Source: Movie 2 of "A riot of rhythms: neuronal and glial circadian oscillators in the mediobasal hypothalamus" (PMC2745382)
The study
The authors culture brain slices from adult PER2::LUC knock-in mice, in which the clock protein PER2 is reported by luciferase, and follow the light from tissues and single cells for days, away from the master clock in the suprachiasmatic nuclei.

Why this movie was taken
It follows one slice culture before and after forskolin (10 μM), an adenylate cyclase activator, added at 164 h. The 300 μm coronal explant contains the dorsomedial, ventromedial and arcuate nuclei, the median eminence/pars tuberalis at the base, and the ependymal layer lining the third ventricle. Single panel; brightness (shown green) is PER2::LUC bioluminescence, recorded in darkness at 37 °C with an EM-CCD camera and 20× objective. The caption gives 214 h at one frame per hour; this file has 99 frames and its printed clock reads 0 to 196 h, so about 2 h per frame. No scale bar is shown.

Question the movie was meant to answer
How does PER2::LUC light behave over time in different regions and cells of the slice, and does forskolin change it?

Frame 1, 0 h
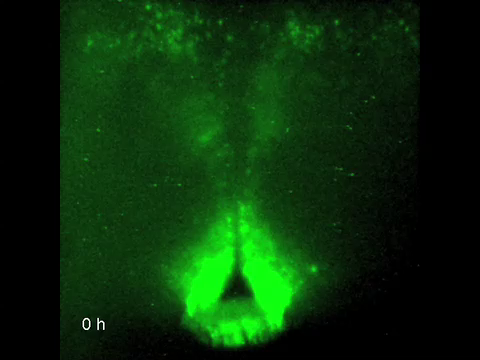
This coronal slice holds a set of hypothalamic clocks cut off from the suprachiasmatic nuclei. In each clock cell, CLOCK and BMAL1 drive *Per* and *Cry*, and the PER and CRY proteins build up, shut off their own transcription and are degraded, a loop of about 24 h. PER2::LUC light therefore tracks PER2 abundance. The experiment asks how long each region and cell keeps cycling and staying in step without the master clock. It then tests whether forskolin, which raises cAMP and is known in other cells to induce *Per* through PKA and CREB, can restart or realign them.

At 0 h PER2 is already abundant at the base. The arcuate nuclei on either side of the ventricular recess glow strongly enough to saturate the display, so cell differences there are hidden. Light also comes from the walls of the narrow ventricle above, probably ependymal cells with adjacent arcuate tissue, and from the median eminence/pars tuberalis below the cell-free recess. Paired, fainter patches further dorsally are probably dorsomedial nuclei, with scattered point sources above them that may be single cells. The lateral tissue, including the likely ventromedial nuclei, emits little. The base is probably near a PER2 peak, but one frame cannot separate phase from expression level or cell density.

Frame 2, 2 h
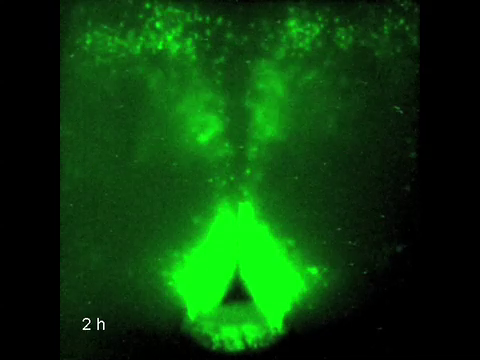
PER2 is still accumulating across most of the slice, so my earlier suggestion that the whole base was near its peak was wrong for the arcuate nuclei. In two hours the saturated arcuate signal has spread up both ventricular walls and outward into flanking tissue that was only moderately bright. This is probably dimmer cells crossing the display limit as PER2 synthesis outpaces degradation, rather than cells moving. The presumed dorsomedial nuclei also brighten on both sides, and many more point sources, probably single cells, stand out above them.

The median eminence/pars tuberalis does not join the rise: it holds level or dims slightly. Its clock is probably at an earlier-peaking phase, near or just past its PER2 maximum. Early changes in luciferin supply or tissue recovery after slicing could add to the brightening, but a simple slice-wide increase would not spare this region. A full cycle is needed to confirm the phase difference.

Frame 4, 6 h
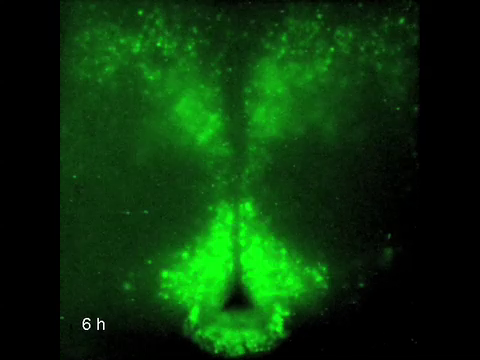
The arcuate nuclei have passed their PER2 maximum and are now clearing the protein. They still saturate the display at 4 h but break up into individual bright cells by 6 h, probably because PER/CRY have shut off transcription while PER2 degradation continues. Saturation hides when the decline began. It seems to start medially: a dim seam opens along the ventricular walls by 4 h and widens by 6 h, while cell clusters at the lateral arcuate margins stay bright or become clearer. Medial cells, possibly including ependyma, may therefore lead lateral ones.

The presumed dorsomedial nuclei also turn over, brightening to 4 h and then dimming, and the dorsal point sources fade by 6 h.

The median eminence/pars tuberalis begins to dim too. Its centre is still saturated at 4 h but only moderately bright and granular by 6 h, so it turns over at about the same time as the arcuate, without having shared the arcuate's rise. Single cells along its margin are easier to see, partly because the neighbouring glare has fallen. Because every region now dims together, waning luciferin or medium glow could add to the decline.

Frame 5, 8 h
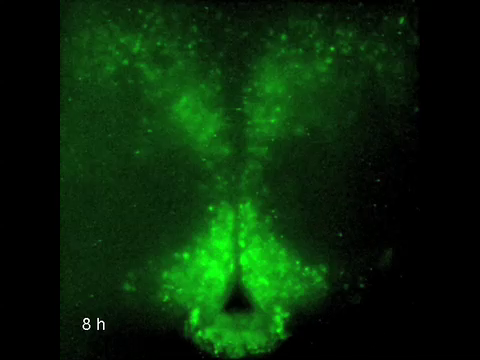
The arcuate nuclei keep clearing PER2. The saturated sheets on both sides have broken into separate bright cells and small clusters over a dimmer background, as expected once PER/CRY repression cuts synthesis and existing protein is degraded. In other cells this turnover depends on CK1 phosphorylation and the proteasome. The uneven fading could reflect different phases or different peak PER2 levels, which one falling limb cannot separate.

The brightest survivors now lie mostly in the medial arcuate, some right against the ventricular wall, while the lateral clusters have dimmed. This undercuts my earlier suggestion that medial cells lead; the dark seam is probably the ventricular lumen, exposed as surrounding glare fell.

The presumed dorsomedial nuclei and dorsal point sources fade too. The median eminence/pars tuberalis dims by a little under a fifth, mostly across its centre, while its paired lateral clusters stay its brightest part. Its PER2 is therefore falling alongside the arcuate's, probably at a similar phase. A loss shared by every region is what synchronised clocks would give just after slicing, but it would also follow from falling luciferin, so only a later rise can separate the two.

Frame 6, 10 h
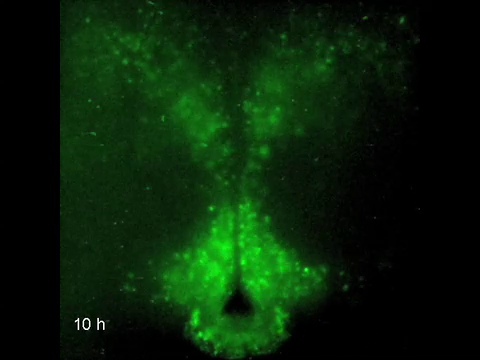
The arcuate nuclei are still on the falling limb, with PER2 breakdown outpacing synthesis. The large medial patches that were near saturation at 8 h dim on both sides, leaving separate bright cells along the ventricular wall and through the nucleus. The decline is gradual over these two hours, as expected when repression removes new protein while the existing pool decays over hours.

Not every cell follows the average. One cell in a lateral arcuate margin stands out more brightly than before, as does a spot beside the ventricle just below the presumed dorsomedial nucleus. These may be later-phased clocks, but one interval cannot exclude flicker.

The median eminence/pars tuberalis loses about another fifth of its light, across its centre and in one lateral cluster, while the opposite cluster stays bright. It is continuing a PER2 decline that runs alongside the arcuate's, with some cells holding back. With the presumed dorsomedial nuclei also dimmer, falling luciferin is hard to dismiss until some region rises again.

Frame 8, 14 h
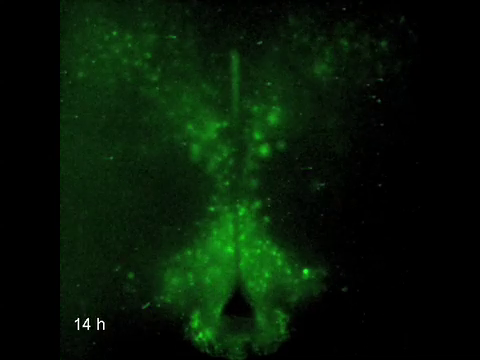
The ependymal layer of the dorsal third ventricle starts accumulating PER2 while the nuclei around it are still clearing theirs. A midline strip that was dark at 10 h glows faintly at 12 h and is a distinct narrow band by 14 h, probably the closely apposed ependymal walls. This rise against a falling arcuate makes luciferin exhaustion a poor explanation for the decline. It suggests that the ependymal clock runs many hours out of phase, so the ventricular-wall light I attributed partly to ependyma at 0 h was probably mostly arcuate.

The arcuate dims steadily to a low haze with scattered bright cells, and the presumed dorsomedial nuclei lose diffuse light, exposing rounded sources beside the ventricle. The lateral arcuate cell and the spot below the dorsomedial nucleus stay bright throughout, so they are not flicker and are probably later-phased clocks. The median eminence dims centrally, while one lateral cluster, probably pars tuberalis, holds its light, hinting at separate clocks within that region.

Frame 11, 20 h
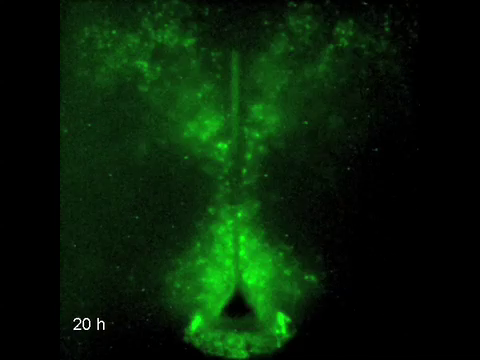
The arcuate nuclei have passed their PER2 trough and begun a second cycle, so they keep oscillating without the suprachiasmatic nuclei. Repression has presumably eased enough for CLOCK/BMAL1 to drive *Per2* again. Light stays low to about 16 h, then climbs, fastest from 18 to 20 h, and is strongest in medial tissue flanking the ventricle while the lateral margins lag. This recovery rules out luciferin exhaustion as the main cause of the earlier decline.

The bright lateral arcuate cell fades by 18 h as its neighbours rise, which supports a genuinely different phase. Rounded sources beside one presumed dorsomedial nucleus also fade, while both nuclei and the dorsal cells regain light. The ependymal band is brightest at about 16-18 h and already weaker by 20 h, so it peaks close to the arcuate trough and turns over as the arcuate rises.

Both lateral clusters, probably pars tuberalis, are already brightening by 18 h, and the median eminence fills in by 20 h. This region passes its trough at about 14-16 h and rises with the arcuate, so in this half-cycle the two clocks run nearly in step.

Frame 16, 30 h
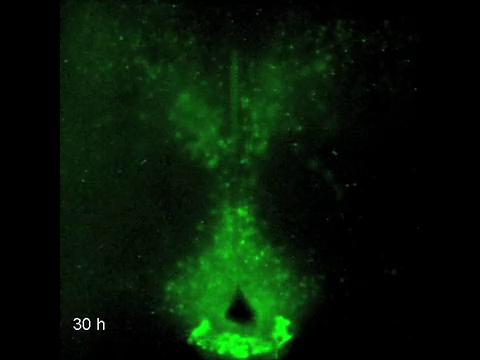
The arcuate nuclei complete their second PER2 peak and begin clearing the protein, while other compartments turn over on their own schedules. Medial arcuate light peaks around 22-24 h and then falls. The lateral margins fill in later, peak around 24-26 h and persist to about 28 h, so medial cells appear to lead in this cycle.

As the arcuate fades, light fills in the dark midline seam and encroaches on the ventricular recess from its walls and floor. These lining cells, probably ependyma or tanycytes, seem to be accumulating PER2 out of phase, so the seam was probably not all lumen, as I suggested at 8 h. The dorsal ependymal band behaves similarly, nearly vanishing by 24-26 h and faintly returning by 30 h.

The median eminence/pars tuberalis climbs to saturation by about 24-26 h and stays there to 28 h, barely dimming by 30 h. Having risen with the arcuate, it now peaks roughly 2-4 h after it and holds PER2 longer, although saturation blurs the exact time. In the presumed dorsomedial nuclei, ventromedial clusters dim first while dorsolateral tissue persists on one side, suggesting phase differences within a nucleus; the dorsal cells also fade.

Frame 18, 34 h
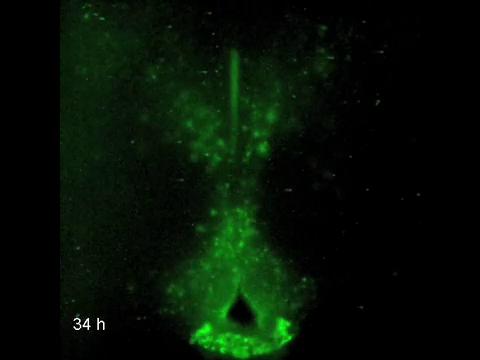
The ependymal layer is now building PER2 while the arcuate nuclei clear it, the second time the slice has shown this opposition. The dorsal midline band, faint at 30 h, brightens steadily and extends ventrally by 34 h. Having risen at 10-14 h and nearly vanished by 24-26 h, it is probably a sustained clock in near antiphase to the arcuate. The walls of the ventricular recess also emerge as a bright rim continuous with a midline streak. These cells are probably tanycytes or ependyma in a similar phase, although falling arcuate glare exaggerates the rim.

Arcuate light falls most in the diffuse and lateral tissue, leaving individual cells clearest near the dorsal midline. The presumed dorsomedial nuclei lose diffuse light too, but rounded sources beside the ventricle persist and one brightens, echoing the late-phased cells seen around 14 h.

The median eminence/pars tuberalis finally turns over. Its saturated sheet becomes granular by 34 h, with the decline starting hours after the medial arcuate's, supporting a later peak.

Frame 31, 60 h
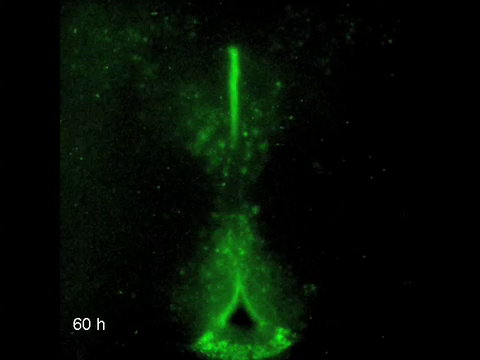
The arcuate nuclei complete a third PER2 cycle about 24 h after the second, so their clock network still has a coherent rhythm without the suprachiasmatic nuclei. Light is lowest near 38 h, climbs to a broad peak around 46-48 h and falls through 60 h. This peak saturates the display less than the last, probably because cells are drifting out of step or cycling more weakly.

The ependymal layer again opposes the arcuate, with its dorsal band and recess lining brightest at 56-60 h. The dorsal band dips only slightly around 46-50 h instead of nearly vanishing, so its PER2 baseline has probably risen, and falling arcuate glare alone cannot explain the brightening.

The median eminence/pars tuberalis peaks near 48-50 h and is still close to that level at 52 h, then falls quickly, so its lag is about 2 h. The dorsal cells instead brighten by about 42 h, ahead of the arcuate. Rounded cells in the presumed dorsomedial nuclei do not share one peak: on one side they are clearest at 34-36 h and then fade, while on the other they are brightest at about 38-46 h. Phases are therefore scattered within and between these nuclei, suggesting weaker synchrony there.

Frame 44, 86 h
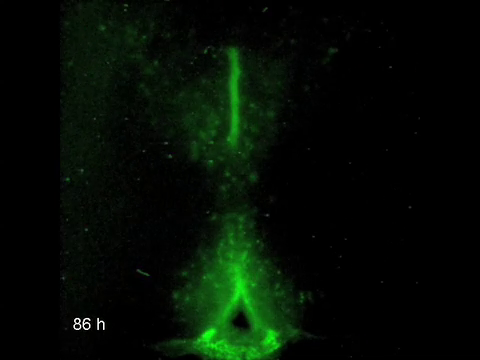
The arcuate nuclei complete a fourth PER2 cycle with a shallower swing, and it comes a little early: light builds to a diffuse peak near 68-70 h, about 22 h after the third, falls to a low near 78-82 h and begins rising around the recess apex by 86 h. A period slightly under 24 h fits other cultures of the arcuate with the median eminence and pars tuberalis, which average about 23 h (PMC3084722). Individual cells remain bright at different times, so waning synchrony probably contributes to the damping, though weaker cellular rhythms could too. Rounded cells between the arcuate and presumed dorsomedial nuclei roughly follow this phase, whereas ventral dorsomedial clusters stand out at 78 h as the arcuate dims.

The dorsal ependymal band peaks at about 62-64 h and fades until 76 h, then pauses or recovers slightly at 76-86 h, while the arcuate is low. Its opposition to the arcuate therefore continues, but as a weak rhythm on a falling baseline. The recess lining is distinct again at 78-82 h.

The median eminence/pars tuberalis still cycles: it peaks near 72 h, a few hours after the arcuate, and dims by about 15% to a low at 82-86 h. Faint extensions appear from its lateral edges as the base narrows, probably cell outgrowth or explant remodelling rather than a clock response.

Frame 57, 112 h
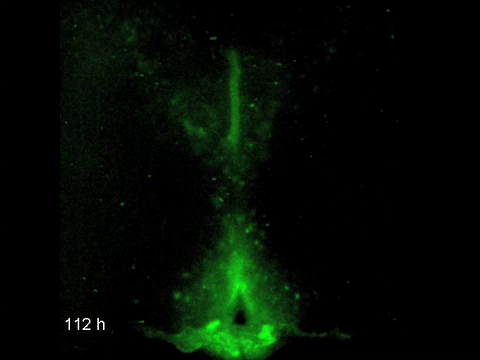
The arcuate nuclei run a fifth PER2 cycle, shallower again and about 22 h after the fourth. Separate cells brighten to a broad peak at about 90-94 h, the nucleus fades to a smoother haze by 100-104 h, and light climbs again above the recess apex by 108-112 h. A few lateral-margin cells stand out from 104 h while the bulk is low, so cells spread across phases probably help flatten the summed rhythm.

Ventral clusters in the presumed dorsomedial nucleus, mainly on one side, are clearest at 100-104 h, about a day after their appearance at 78 h and again while the arcuate is low. That recurrence supports a real clock there, out of phase with the arcuate.

The dorsal ependymal band dims in steps: it falls from 88 to 98 h, holds or recovers very slightly to about 108 h, then falls again. A damped rhythm therefore seems to ride on a baseline that is running down; gradual cell loss is also possible.

The median eminence/pars tuberalis peaks at about 96 h, some hours after the arcuate, and dips by roughly a tenth at 104-106 h, so its rhythm persists at low amplitude. Glowing tissue spreads outward on both sides while the recess narrows. Because these extensions emit light, they contain PER2::LUC-expressing cells or processes, which favours outgrowth or flattening of the explant.

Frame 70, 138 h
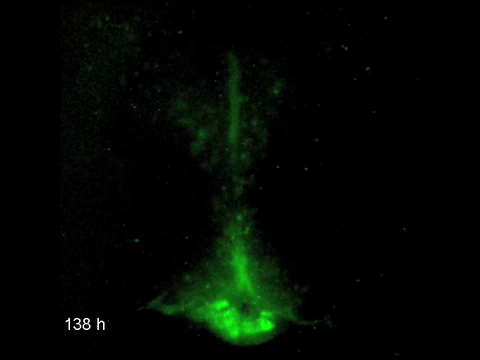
The arcuate nuclei let their sixth PER2 peak, at about 110 h, decline and run through a seventh, each now only a shallow swing. Medial and flanking tissue dim to a low near 120-122 h, the streak above the recess strengthens again at 130-134 h, and it is weaker by 138 h. Successive peaks still come about 22 h apart. The nucleus is mostly smooth haze, consistent with desynchronised cells averaging out, though weaker cellular rhythms could contribute.

The presumed dorsomedial nuclei stay patchy rather than unified. Both fill in diffusely at 116-120 h, one side's ventral cluster stands out at 120-124 h, and a different, more medial spot takes over at 130-136 h, so neighbouring cell groups seem to peak hours apart. The dorsal ependymal band dims to about 122 h, holds nearly steady to 132 h and then dims again, a last trace of its rhythm.

The recess nearly closes as the median eminence draws up toward it, and one lateral extension shortens, so contraction or folding now fits better than the continuing outgrowth I proposed. The basal clumps lose light after about 120 h, so their dense look at 138 h probably reflects compacted tissue rather than rising PER2. This drifting, damped state is close to the baseline forskolin will meet.

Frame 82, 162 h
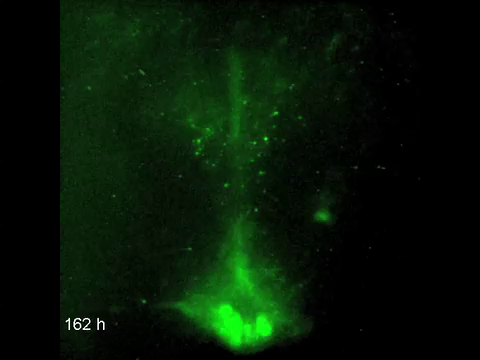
The arcuate nuclei stay on their damped plateau to 158 h, drifting down with little visible swing, so the summed clock is nearly flat. The presumed dorsomedial nuclei still fluctuate: one ventral cluster stands out again, clearest near 152-154 h, and the opposite nucleus fades and partly returns by 158 h. The spacing from its last appearances is irregular, so these cells are probably poorly synchronised. The dorsal ependymal band stays dim. The recess reopens by 150-158 h as the median eminence softens, so the near-closure I described was not progressive contraction. Lateral to the arcuate, a compact source appears by 154 h and brightens, probably a cell or small cluster.

By 162 h, the median eminence/pars tuberalis saturates into merged clumps, the compact source brightens, and sharp points, probably single cells, flank the dorsal ventricle. If the clock is slightly offset, this may be forskolin inducing *Per2* through cAMP and CREB. However, a diffuse glow also rises over dark tissue and at the margins, much of the arcuate gain is no larger than this background, and the ependymal band stands out no more than before. Fresh medium, handling or refocusing therefore probably contributes, and persistence must decide.

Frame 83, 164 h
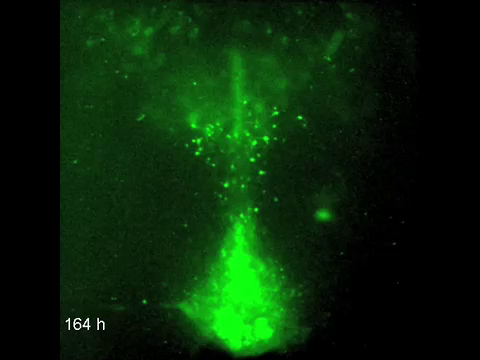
The arcuate nuclei abruptly escape their damped plateau: within one frame, medial tissue goes from a dim streak above the recess to a saturated wedge, and many separate cells light up along its flanks. That is faster than any rise since the first hours of the recording and fits forskolin: raised cAMP probably acts through PKA and CREB to induce *Per2* in many cells at once, whatever their phase.

The response reaches beyond the arcuate. More cells glow between the arcuate and the presumed dorsomedial nuclei, which brighten on both sides, as do the rounded dorsal cells and the long-faded ependymal band, so that layer is still alive and responsive. The likely ventromedial nuclei gain only a faint diffuse glow, and the compact lateral source brightens modestly. These unequal changes argue against a uniform gain in luciferin or exposure, though a raised background adds to all regions and sharper focus may help reveal cells.

The basal clumps persist, so the 162 h change was not merely transient handling, but saturation hides any further rise there. Acute induction alone does not show resynchronisation; later cycles must test that.

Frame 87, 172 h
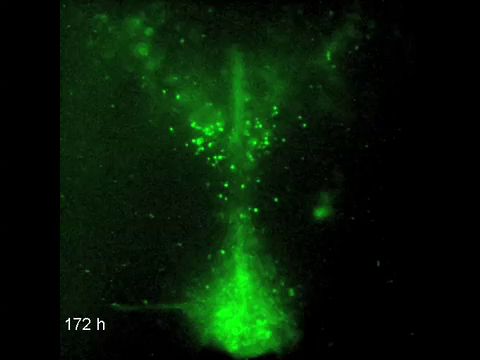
The arcuate nuclei reach the crest of the forskolin response by about 166 h and then clear PER2 together. Saturated light first spreads to most of the medial tissue, then retreats from the dorsal tip and margins, and by 172 h the wedge is granular. Such a steep, shared fall after days on a flat plateau suggests many cells were pushed to a similar phase. PER/CRY feedback and a waning cAMP/CREB drive could both cause it, so the next rise must show whether the clocks were truly reset.

The median eminence/pars tuberalis responds too: gaps between its clumps fill in at 166 h, and it stays near its maximum to about 170 h before it dims. It turns over roughly 2 h or more after the arcuate, although saturation blurs the crest.

The presumed dorsomedial nuclei lose diffuse light after about 166-168 h, but many point-like cells along their ventral edges stay bright. On one side they are still near their brightest at 172 h, about 6 h after the arcuate crest. The ependymal band stands out against its surroundings as clearly as before. These cells probably respond longer or turn over later, and their persistence argues against general luciferin loss.

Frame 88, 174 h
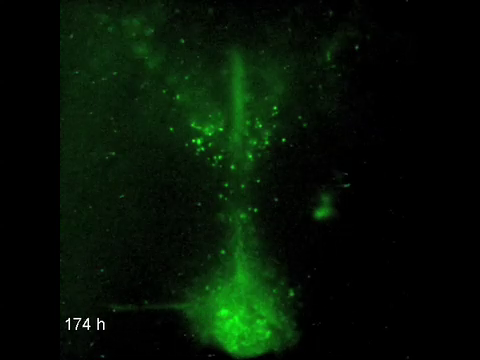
The arcuate nuclei keep clearing the PER2 that forskolin induced, and the fall is steep. In two hours the saturated medial core along the midline drops to a moderate haze, the flanks dim with it, and only a thin streak remains above. Because medial and lateral tissue decline together, most cells are probably in the same repressive, degrading phase, unlike the flat plateau before treatment. This could still be the tail of a shared acute pulse rather than a reset clock.

The median eminence/pars tuberalis dims less, by about a fifth against a third or more in the arcuate, and keeps near-saturated clumps. This continues its later turnover, though a higher peak hidden by saturation would look the same.

The presumed dorsomedial nuclei and the dorsal cells also fade. The same point-like ventral cells remain visible but weaker, so they too are now probably turning over. The ependymal band holds its light, as does most of the compact lateral source, which argues against general luciferin loss and suggests slower or differently phased responses there.

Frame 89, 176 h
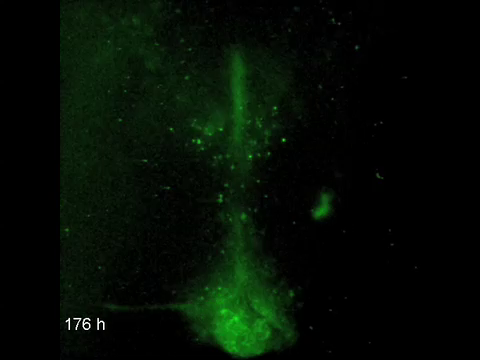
The arcuate nuclei are still clearing PER2 about 12 h after forskolin, now approaching a low: the medial core and the streak above it dim again, leaving a faint haze. The median eminence/pars tuberalis now follows clearly, its near-saturated clumps dropping to moderate, granular light. That fits either a short lag behind the arcuate or a higher peak. A narrow dark cleft reappears between them on one side, probably the ventricular recess emerging as glare from the surrounding tissue falls.

The ventral cells of the presumed dorsomedial nuclei also lose light on both sides, many fading close to background and a few staying bright, while the dorsal cells nearly vanish. These late responders have therefore turned over too, probably within hours of the arcuate.

The ependymal band and compact lateral source hold their light, so the loss remains tissue-specific rather than general luciferin depletion. A shared decline fits synchronised clocks, but only a coordinated rise would separate a reset from a decaying acute pulse.

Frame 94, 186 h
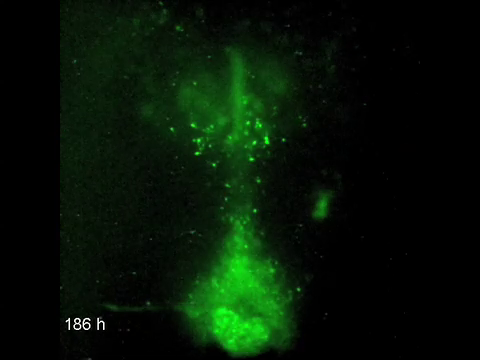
The arcuate nuclei reach a clear PER2 trough at about 178-180 h and then start a new, steep cycle, the coordinated rise needed to tell a reset clock from a decaying acute pulse. Medial tissue above the recess begins recovering by 180-182 h, the flanks follow, and by 186 h the wedge is near saturation. Coming about 20 h after forskolin, this fits a roughly daily rhythm in which PER/CRY repression has lifted across many cells together. The swing is far larger than the pre-treatment plateau, so resynchronisation is probable, though stronger rhythms within cells could contribute.

The median eminence/pars tuberalis is still dim at 180-182 h and climbs mainly from 184 h, keeping at most a short lag. The presumed dorsomedial nuclei also bottom near 180 h; diffuse light returns from 182 h and their ventral point-like cells brighten sharply by 186 h, so these clocks now rise nearly with the arcuate.

The ependymal band and compact lateral source hold or dim slightly, so the rise is not a general gain in light output.

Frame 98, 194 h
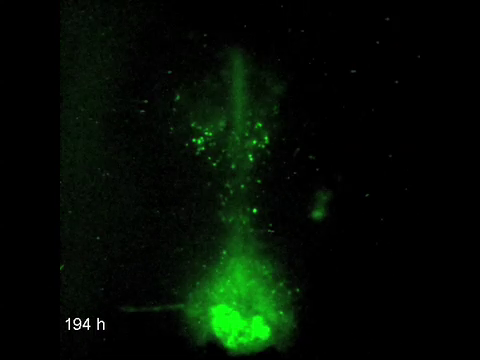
The arcuate nuclei complete a full cycle after forskolin: PER2 crests at about 188-190 h, roughly 22-24 h after the induced peak near 166 h, and then falls together across the nucleus. The medial core leaves saturation, and the dorsal apex retreats from 190 h. This second high, shared peak strongly supports a reset rather than a decaying acute pulse, though stronger rhythms within cells may still add to it.

The median eminence/pars tuberalis saturates by 188 h and largely stays so at 194 h, while the arcuate is already clearing PER2. Its crest falls near 190-192 h, about 2 h after the arcuate's, and its decline is slower. The lag seen after the first pulse therefore persists, although saturation hides the true peak.

The presumed dorsomedial nuclei lose diffuse light after 188-190 h, but many of their ventral point-like cells stay bright to 192 h and dim only modestly by 194 h, as after the first pulse. The ependymal band dims too, without its early antiphase. The compact lateral source fades except at its ventral end, so it probably contains several cells.

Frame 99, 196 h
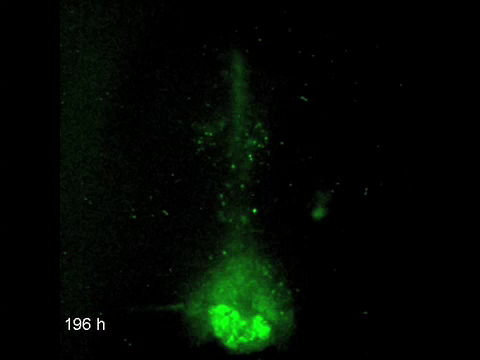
The arcuate nuclei are well down the falling limb of their second post-forskolin cycle. The medial core loses light along with its flanks, leaving a haze, and the dark cleft of the ventricular recess reappears as it did at 176 h. The median eminence/pars tuberalis now turns over too: its saturated clumps break into bright granules while the arcuate is already low, which supports a persisting lag, though saturation still hides its peak.

The ventral cells of the presumed dorsomedial nuclei drop sharply, more on one side, after dimming only modestly by 194 h. They probably entered their clearance phase late but nearly together, as after the first pulse. The ependymal band and lateral source dim slightly, while one cell beside the midline stays bright, so uniform luciferin loss is unlikely.

Forskolin thus probably restored a large, shared rhythm while regional phase differences survived. A single repeated cycle cannot show how long this lasts, or separate realigned cells from stronger cellular rhythms.

